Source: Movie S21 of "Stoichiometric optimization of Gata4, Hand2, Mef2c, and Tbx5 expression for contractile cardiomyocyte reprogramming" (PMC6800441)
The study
The authors use retroviruses to make mouse embryonic fibroblasts express four heart transcription factors, Gata4 (G), Hand2 (H), Mef2c (M) and Tbx5 (T), from a single vector. The order of the genes in the vector alters how much of each protein is made. They test how this affects conversion of fibroblasts towards a heart muscle cell state.

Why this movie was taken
It is one of four movies (S19-22) made to relate sarcomere organisation to cell behaviour in living cells. The fibroblasts come from Titin-eGFP reporter knock-in mice and received the M-G-H-T vector; they were cultured in induction medium with Tgf-β inhibitors. Green is titin-eGFP, which labels the M-band of the sarcomere. Single panel, filmed live at day 18 after transduction with a 40X objective; the legend says epifluorescence microscope. No clock or scale bar is printed; the frame interval is not stated. The file has 357 frames, only about 96 of them distinct, so many are repeats.

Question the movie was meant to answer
How is the titin-eGFP signal arranged in these cells, and does it change or move over time, and if so where and how?

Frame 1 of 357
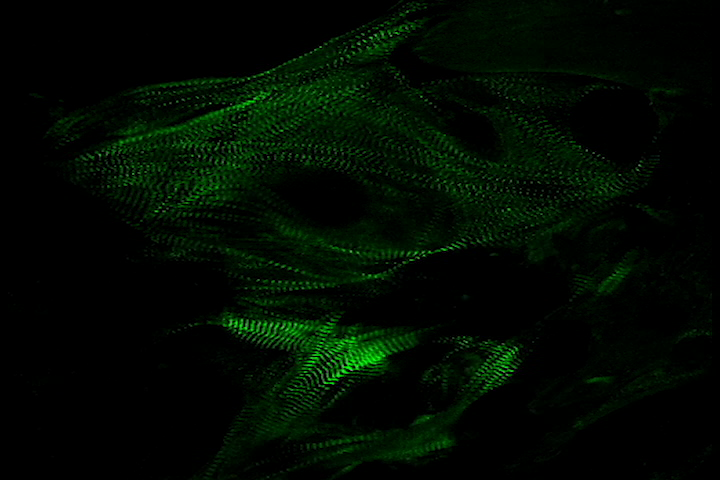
These fibroblasts, driven by Mef2c, Gata4, Hand2 and Tbx5, have built the contractile machinery of heart muscle. In striated muscle, each half-sarcomere has a titin molecule running from Z-disc to M-band, which helps centre the myosin filaments and acts as a spring. Because eGFP here marks titin at the M-band, each stripe should report the middle of one sarcomere. In a working cardiomyocyte, calcium released into the cytoplasm lets myosin pull on actin, so the stripes draw together and then spread again as titin recoils. The movie asks whether these sarcomeres do that, or are assembled but idle.

By day 18 assembly is well advanced, though uneven. The large spread cell, or closely packed group, carries many slender myofibrils, seen as rows of regular dots that curve around dark areas, some probably nuclei and others gaps. Below it, myofibrils have aligned sideways into broad bundles with continuous cross-stripes, but these bundles meet at angles, so their pull would not share one axis, unlike in a mature, rod-shaped cardiomyocyte. Neighbouring cells show little titin, suggesting incomplete conversion, although some may lie out of focus. One frame cannot show whether any of these sarcomeres contract.

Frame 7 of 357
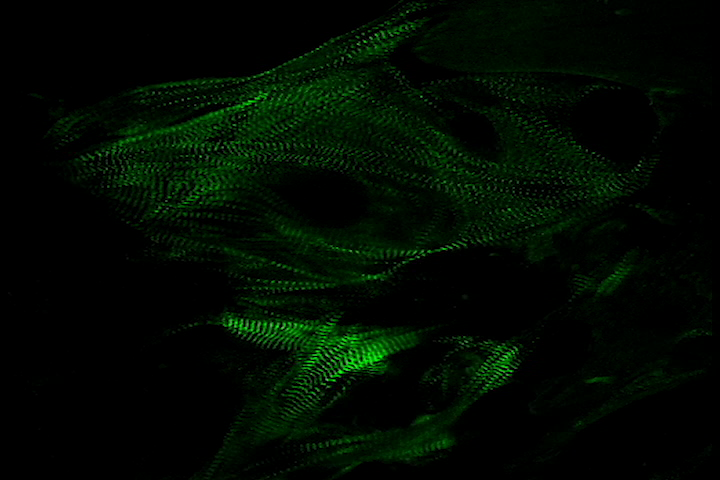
The sarcomeres of the large cell and of the broad bundles have both moved as if contracting, the first sign that this machinery works. Along the large cell's long myofibrils, beside the oval dark area, titin M-bands have shifted towards the cell's middle from both sides, by up to about a third of the distance between M-bands, while the cell's ends stay put. Where the bundles meet, M-bands that ran as nearly continuous chevrons look wavier and broken, but the bundle tips hold. Inward shift between fixed ends fits myosin shortening the central sarcomeres while the outer ones are stretched, so the contraction is nearly isometric. Calcium probably triggered it, but is not imaged.

The change arrives in one step and fills only a narrow strip across each cell; M-bands on either side of the strip barely move. Probably the picture was recorded line by line, so a brief twitch marks only the lines read at that moment. A focus shift would blur M-bands, not move them towards each other. Without a return, this cannot yet be called a beat.

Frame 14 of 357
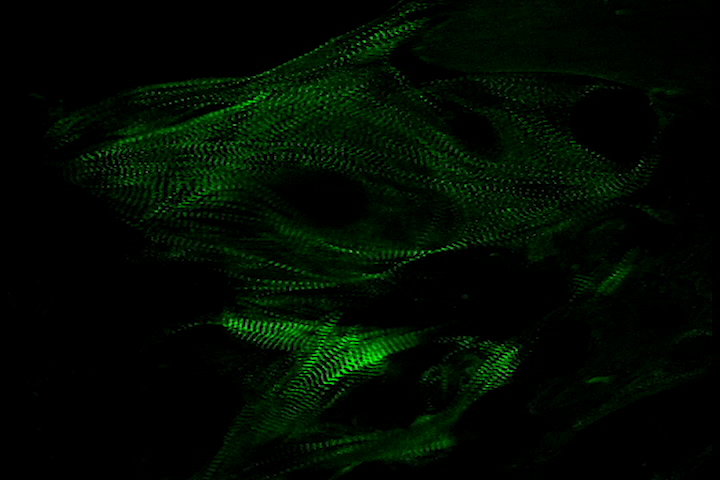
The sarcomeres that had shifted, both where the bundles meet and in the strip across the large cell, are back in place, so that contraction was reversible. The titin M-bands at the junction have rejoined into nearly continuous chevrons. Probably calcium fell, myosin released actin, and titin recoil with pull from the anchored ends restored register. Such a return is far too quick and exact for myofibril remodelling.

Other sarcomeres are already moving. In the large cell, M-bands on the far side of the oval dark area have shifted towards the cell's middle by more than a quarter of their spacing, and those towards the tail of the oblique bundle have shifted slightly towards the junction. So the large cell is active, and the next twitch has marked a different strip of each cell.

The disturbed pattern seemed to hold only because one picture is shown several times, so how long the sarcomeres stay shortened cannot be read here. The bundle tips and cell ends again stay almost still.

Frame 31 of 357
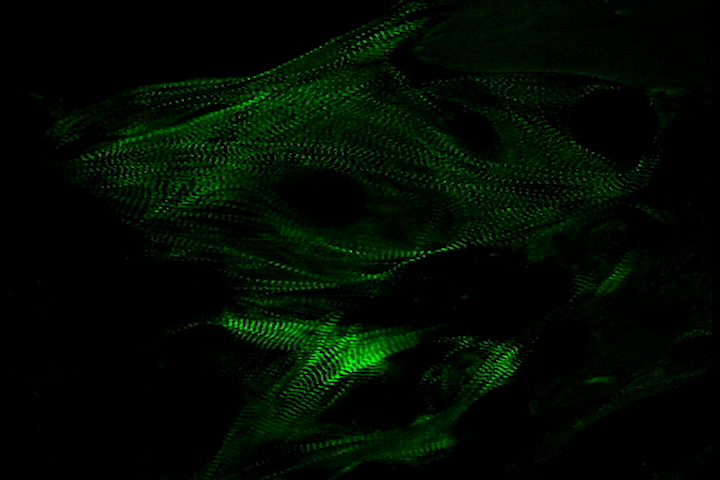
The sarcomeres keep twitching through this interval, each time in a different strip of the cells. First the large cell contracts again: M-bands of its central myofibrils shift inward from both sides, while those at the upper end of the junction slip towards the chevrons. Next the chevrons themselves slide towards the junction, by up to about half an M-band interval. Last, the junction becomes crowded and wavy, while the large cell is nearly still.

The two ends of the oblique bundle thus move towards each other, as expected if myosin shortens sarcomeres in its middle while the tips stay anchored. Probably repeated calcium rises drive this, though calcium is not imaged. The denser titin signal at the junction could reflect crowded sarcomeres or overlapping myofibrils sliding over one another.

The stillness of the large cell in the last picture need not mean rest, because cells lying at different heights were probably recorded at different moments. Activity recurs in every new picture, but a rhythm cannot be read.

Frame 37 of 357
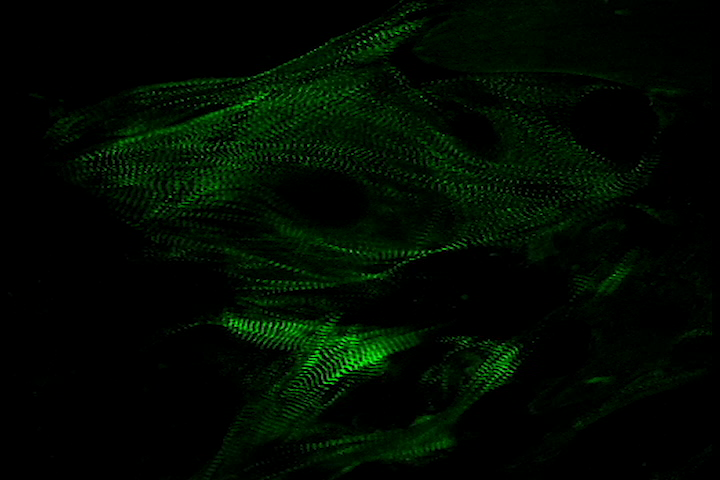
The sarcomeres where the bundles meet have regained their register, while those in the neighbouring chevrons and in the large cell have moved. Titin at the junction resolves again into separate stripes. Probably myosin has let go there as calcium fell, and titin recoil with the anchored ends restored sarcomere length.

At the same time, the chevrons farther down the oblique bundle have slid towards the junction by about a quarter to half an M-band interval. In the large cell, the central myofibrils beside the oval dark area are disturbed in a narrow strip and displaced mainly towards the cell's middle. Its sarcomeres are therefore contracting, not idle, and its ends stay fixed, as do the bundle tips.

Aligned chevrons at the junction alone do not mean that the whole bundle is at rest. Reversible movement that returns to the same layout and reappears elsewhere within one picture fits spontaneous beating better than remodelling. Repeated pictures still hide how long each contraction lasts.

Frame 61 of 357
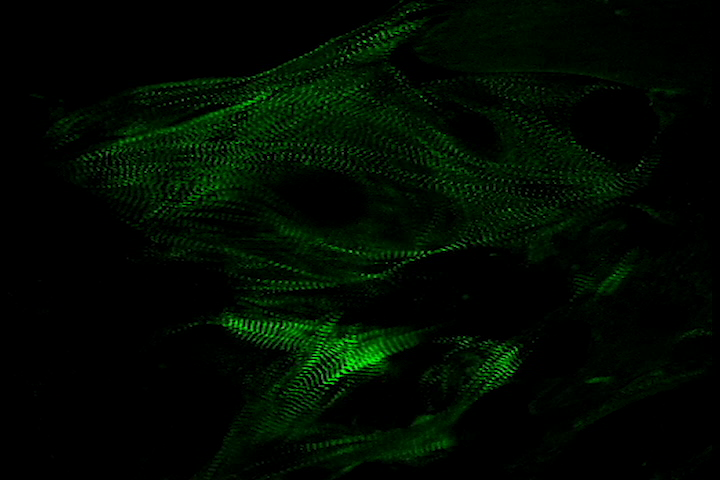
The sarcomeres go through several contractions here, and the large cell shows the clearest so far. Early in the interval its M-bands converge smoothly on the cell's middle in a strip beside the oval dark area. There the central sarcomeres shorten by roughly 5%, while those nearer each end stretch by about 2–4% and the cell's ends stay fixed. This is a tug-of-war inside an anchored cell: myosin does work, but the cell does not shorten.

The bundles follow in other strips. M-bands at the upper end of the junction slip towards the chevrons, then the junction shifts strongly so that its chevrons look bolder, and finally the upper end slips again as its M-bands crowd together. The bold chevrons are therefore a displaced state, not rest, so how neat the stripes look is a poor guide to contraction. The bundle tips barely move throughout.

No new stripes or myofibrils appear, which argues against remodelling. Probably repeated calcium rises cause the twitches, though calcium is not imaged.

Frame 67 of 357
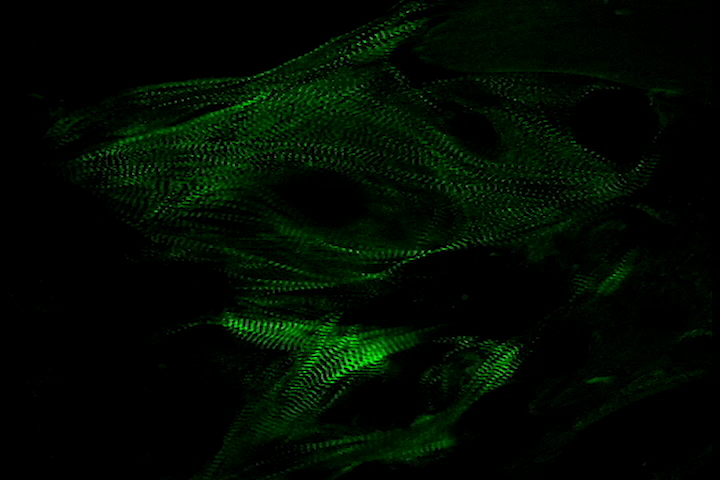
The sarcomeres at the junction separate again as those in the chevrons and the large cell contract. The crowded titin M-bands where the bundles meet return to distinct, closely spaced stripes, so the last displacement was reversible. Probably myosin let go there as calcium fell, and titin recoil with the anchored ends drew the sarcomeres apart.

The neighbouring chevrons have slid towards the junction by about half an M-band interval, which is why they look wavier. This is a clear new displacement along the bundle's axis, not incomplete recovery. In the large cell, M-bands on both sides of a narrow strip beside the oval dark area have moved inward by about a quarter to a third of their spacing. Its sarcomeres are again shortening in the middle while the ends hold.

Activity is therefore not confined to the bundles. The bundle tips and the large cell's ends stay nearly in place, so each contraction remains close to isometric.

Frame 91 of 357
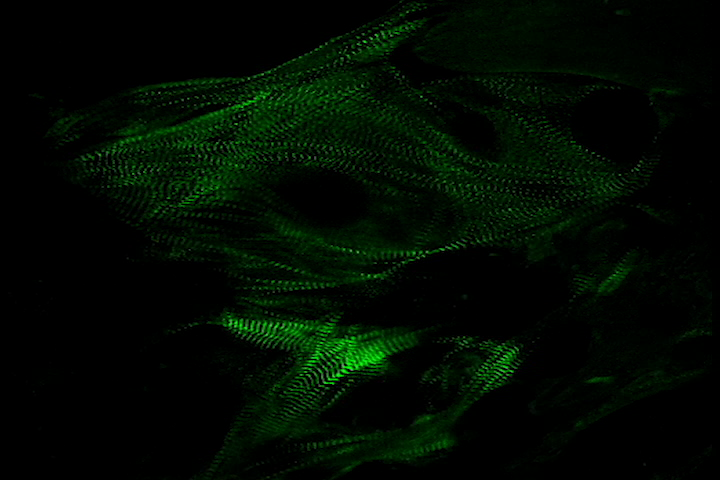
The sarcomeres of the large cell and the broad bundles contract repeatedly through this interval. In the large cell, M-bands on the far side of the oval dark area first move towards the cell's middle, most strongly in the third of four successive pictures, by up to about half their spacing. By the end, M-bands on both sides converge again. Its ends stay fixed, so the shortening is internal.

In the bundles, the moving part changes each time. The smaller neighbouring bundle and the tail shift a little first, then the junction and chevrons together, then the tail, and finally the upper end of the junction, whose M-bands slip towards the chevrons and crowd together. Probably these are separate twitches, each marking only the strip recorded at that moment, so the order need not be a wave travelling along the bundle.

Crowding at the junction therefore reflects movement along the bundle, though overlapping myofibrils probably exaggerate it. The bundle tips stay anchored, and calcium is not imaged.

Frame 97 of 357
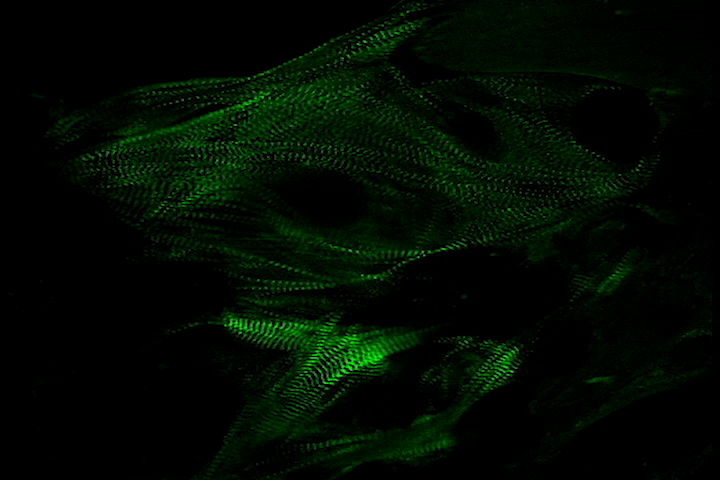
The sarcomeres where the broad bundles meet have separated again, so the crowding was reversible, but the rest of the oblique bundle is not at rest. The junction's titin M-bands return to distinct stripes, some broken where myofibrils appear to overlap. Probably myosin is releasing actin there as calcium falls, and titin recoil with pull from the anchored ends re-lengthens these sarcomeres.

Farther down the bundle, the chevrons and the tail have slid towards the junction by about a quarter to half an M-band interval. This is the same direction of movement as in earlier twitches. Sarcomeres between chevrons and junction probably shorten while those nearer the tail are stretched.

The large cell's strip of converging M-bands has largely returned, with a weaker inward shift left on the far side of the oval dark area. The bundle tips hold still. Repeated displacement and return to the same layout favour spontaneous contraction over remodelling, without establishing a beat rate.

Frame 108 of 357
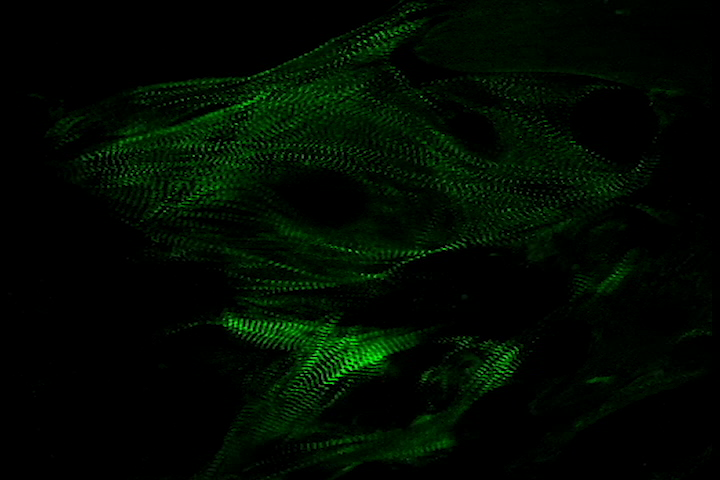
The sarcomeres of the large cell and of the smaller neighbouring bundle contract here, while the broad bundles are close to rest. In the large cell, M-bands in a narrow strip beside the oval dark area move towards the cell's middle, mainly from one side. In the smaller bundle, M-bands slip along its axis towards its stalk by up to about a third of their spacing. The broad bundles' M-bands keep nearly continuous chevrons, apart from a slight shift near the tail.

The fine slanted streaks that flash up just before are not a state of the muscle. That one frame interleaves lines from the pictures before and after it, so it draws streaks wherever M-bands moved between them.

The smaller bundle therefore has contractions of its own. It lies level with the junction, which is still here, so the two groups probably do not twitch together. Separate calcium rises in separate cells would explain this, but calcium and cell borders are not imaged. The large cell's ends and the bundle tips stay put.

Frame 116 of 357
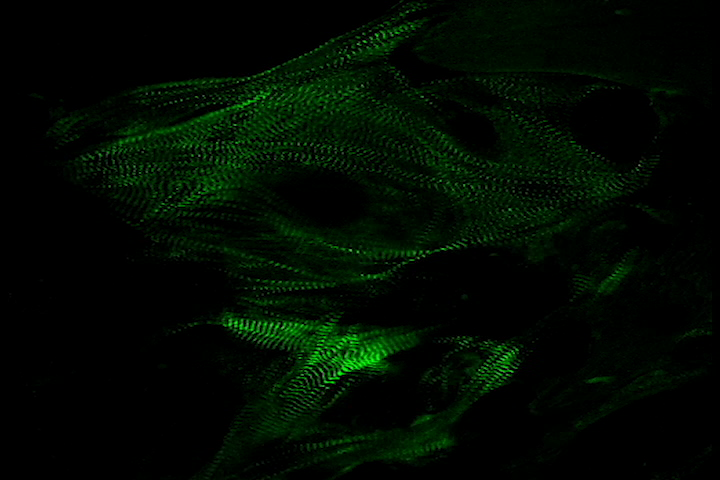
The sarcomeres of the broad bundles contract twice in quick succession, and those of the large cell join in. First the tail and chevrons slide towards the junction, by up to about half an M-band interval, while the junction keeps its order. Then the chevrons are back and the junction breaks into curved, swirling lines. Probably myosin pulls in separate brief twitches as calcium rises, and recovery from the second has not yet been seen.

The swirl suggests an added cause: myofibrils running at different angles probably overlap here, so a small slide of one layer over another would redraw the combined stripes. The pattern may exaggerate how far the sarcomeres shorten.

As the swirl appears, the large cell's M-bands on the far side of the oval dark area also shift towards the cell's middle in a narrow strip, one of its wider disturbances so far. The smaller neighbouring bundle, level with the junction, stays still, so it is not pulled along. The bundle tips and the large cell's ends hold almost in place.

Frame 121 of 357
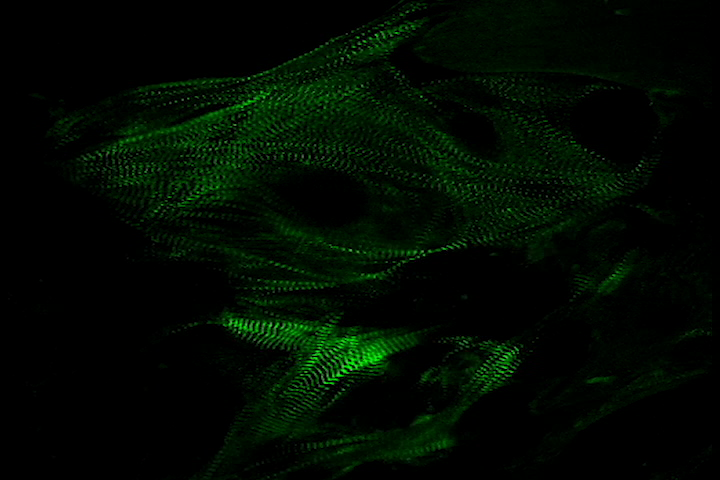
The sarcomeres where the broad bundles meet have come back into register, supplying the recovery that was missing from the last episode. The swirling titin M-bands give way to nearly continuous chevrons, and the whole oblique bundle is close to its resting position. Probably calcium has fallen and myosin has let go, so titin recoil and the anchored ends pull the myofibrils back into line.

The densest part of the junction resolves into a fine crosshatch. This supports the idea that myofibrils at different angles overlap there, so a small slide between layers could make the swirl without much shortening.

The smaller neighbouring bundle now contracts instead: its M-bands slip along its axis towards its stalk, in places by more than half their spacing, while the junction level with it is still. These bundles again act out of step, as separately activated cells would. In the large cell, only a weaker strip of M-bands is disturbed. Each group returns to a familiar layout, which argues against remodelling.

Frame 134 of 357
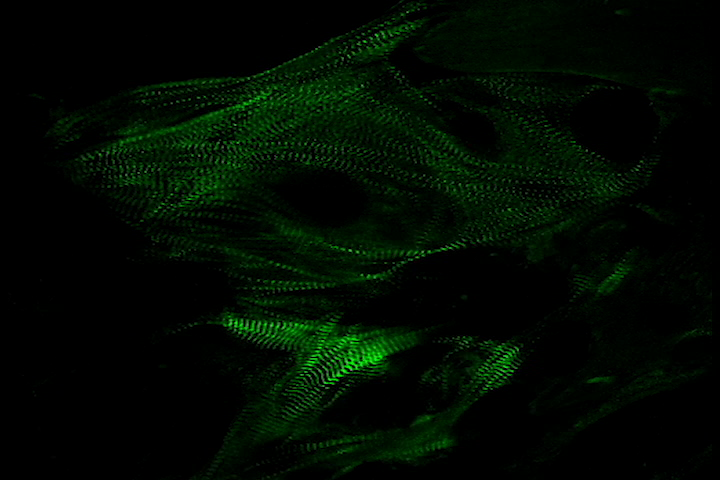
The sarcomeres of the large cell contract first, and then those of the broad bundles. In the large cell, M-bands on both sides of a narrow strip beside the oval dark area converge on the cell's middle, by about a third of their spacing, while the broad bundles stay close to rest apart from a slight shift near the tail. In the next new picture the large cell is nearly back, and the chevrons of the oblique bundle have slid strongly towards the junction, by about half an M-band interval. The junction and the bundle tips hardly move.

Movement in one direction along the bundle, with sharp M-bands and still neighbours, fits shortening between chevrons and junction better than a change of focus. Probably brief calcium rises let myosin pull in each cell, though calcium is not imaged.

Between these two pictures, one frame interleaves lines from both, and the fine slanted streaks it shows are not a contraction state. Because different heights were probably recorded at different moments, the order does not show whether the two cells are coupled.

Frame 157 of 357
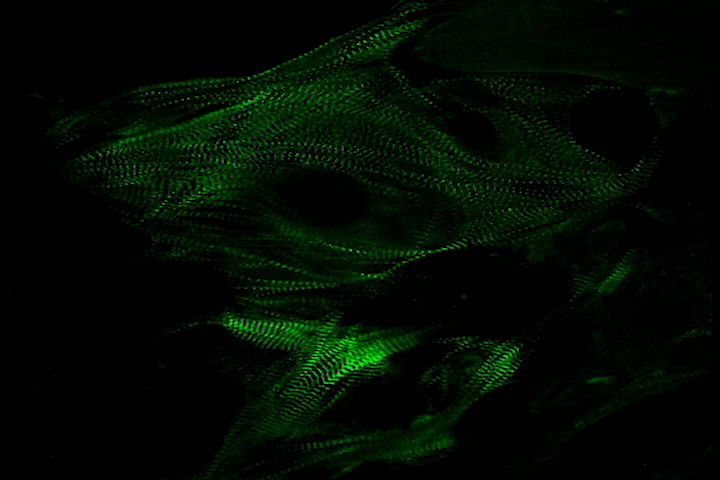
The sarcomeres alternate between clear contractions and a moment of rest. M-bands at the upper end of the junction first slip towards the chevrons. Then the bundles and the large cell all lie close to their resting positions, which gives a good view of the relaxed layout. Next the chevrons slide towards the junction, while in the large cell M-bands on the far side of the oval dark area move towards the cell's middle by about a third of their spacing. At the end, the upper end of the junction slips again and the large cell's M-bands converge from both sides.

The oblique bundle's two parts move towards each other in different twitches, as expected if sarcomeres between them shorten against anchored tips. Probably myosin is activated afresh each time by calcium, which is not imaged.

The densest part of the junction is hard to resolve at the end, perhaps because overlapping myofibrils slide over one another. Recovery from this last displacement has not yet been seen.

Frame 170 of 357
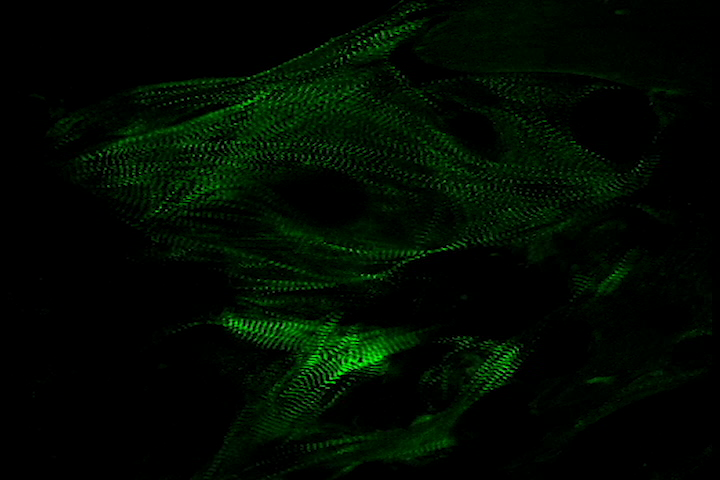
The sarcomeres of the broad bundles contract twice, in neighbouring parts of the same bundle. First the chevrons and tail slide towards the junction, by up to about half an M-band interval or more, as the junction regains its order. Then the chevrons largely return and the junction switches to a curved, crowded swirl, which has not yet recovered. Probably repeated calcium rises make myosin pull, while overlapping myofibrils at the junction slide slightly over one another and exaggerate the swirl.

The large cell is active in both pictures. M-bands on the far side of the oval dark area move towards the cell's middle first, and then those on the near side do, each in a narrow strip. Its ends, the bundle tips and the smaller neighbouring bundle stay nearly still.

The slanted streaks that flash by early in the interval, in the bundles and among the large cell's dots, come from one frame that interleaves lines of two pictures. They are not a separate mechanical state.

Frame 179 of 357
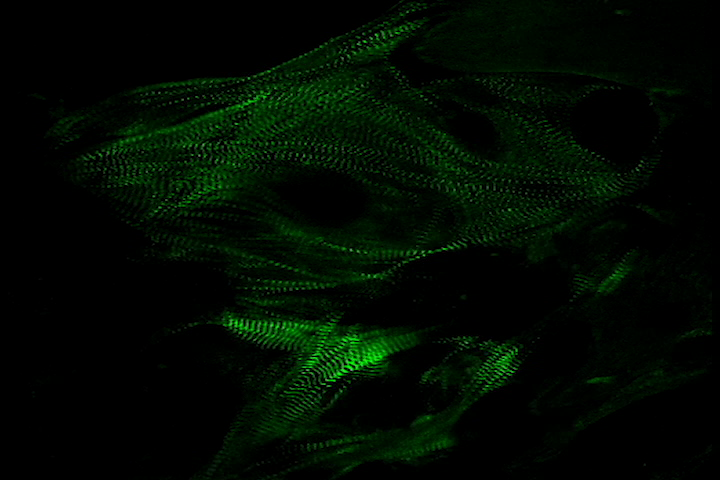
The sarcomeres at the junction have lost the swirl, but the oblique bundle is contracting again. Most titin M-bands where the bundles meet have returned to separate stripes, probably because myosin let go as calcium fell. Beside them, the chevrons and the tail have slid towards the junction by about a third to half an M-band interval, in one of the broadest displacements seen. So this is a local recovery with a new twitch next to it, not rest.

The large cell contracts too. M-bands on both sides of a narrow strip beside the oval dark area have moved inward by about a quarter of their spacing, while its ends stay fixed. The smaller neighbouring bundle and the bundle tips are nearly still.

One picture is shown throughout the second half of this interval, so its hold is not a sustained state. Across all the pictures so far, M-bands move in brief strips and return to the same layout, with titin signal steady, which fits recurrent, nearly isometric contraction rather than remodelling.

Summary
Mef2c, Gata4, Hand2 and Tbx5 have driven these fibroblasts to build sarcomeres, seen at day 18 as regular titin-eGFP M-bands. The large spread cell, or group, carries many slender myofibrils; next to it, myofibrils form broad bundles that meet at angles, with a smaller bundle beside them. All three move. In the large cell, M-bands repeatedly shift towards the cell's middle in a narrow strip, by up to about half their spacing (clearest at frames 7, 20, 44, 67, 86, 91 and 127). In the oblique bundle, chevrons slide towards the junction (26, 37, 67, 97, 134, 151, 164, 176) and the junction's upper end slides towards the chevrons (1, 20, 31, 50, 61, 91, 140, 157); the junction is disturbed or swirls at 7, 56, 80, 116 and 170. The smaller bundle moves mainly at 104 and 121. At frame 146 the bundles and the large cell are near rest. Cell ends and bundle tips barely move, so contraction is nearly isometric. Probably calcium rises let myosin pull and titin recoil restores register. The file holds only 30 different pictures; frames from 180 onward replay the first part, and the slanted streaks at 103, 133 and 163 are two pictures interleaved.

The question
The movie answers where and how the signal moves, but not how fast. Titin M-bands form single-file dots along slender myofibrils in the large cell and continuous cross-stripes or chevrons in the bundles. They shift along the myofibrils and return to the same places, in the large cell as well as in the bundles. At frame 44 the large cell's central sarcomeres shorten by roughly 5% while those nearer its ends stretch by about 2–4%. Movement occupies narrow strips whose position changes from picture to picture, probably because each picture was recorded line by line and a twitch is briefer than one picture. The layout and the overall titin signal stay the same, so remodelling is not evident. Beat rate, contraction duration and calcium cannot be read: there is no clock, pictures repeat, and displacements near half an M-band interval are ambiguous in size.

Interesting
First, sarcomeres shorten although the cells do not. The middle of the large cell contracts while its flanks stretch between fixed ends. In stem-cell-derived cardiomyocytes, stiffer substrates likewise suppress whole-cell contraction but not individual sarcomere dynamics, and sarcomeres compete in a tug-of-war [PMC13574337]. I am fairly sure of the pattern, less of the strain values. Replating on soft and stiff gels with traction-force imaging would test whether anchorage is the limit.

Second, the smaller bundle and the junction lie level with each other yet move in different pictures: the smaller bundle at 104 and 121, the junction at 56, 116 and 170. Since level parts were probably recorded at nearly the same moment, these groups seem to beat out of step, perhaps as uncoupled cells. My confidence is moderate. Calcium and membrane imaging with a connexin43 stain would test it.

Third, disturbed strips within one picture tend to recur about a quarter of the picture height apart, which could mean several beats during each slow picture. My confidence is low, because two sister movies did not show this spacing. Fast full-field imaging of the same cells would give the true rate and show whether the swirl at the junction is sliding of overlapping layers.

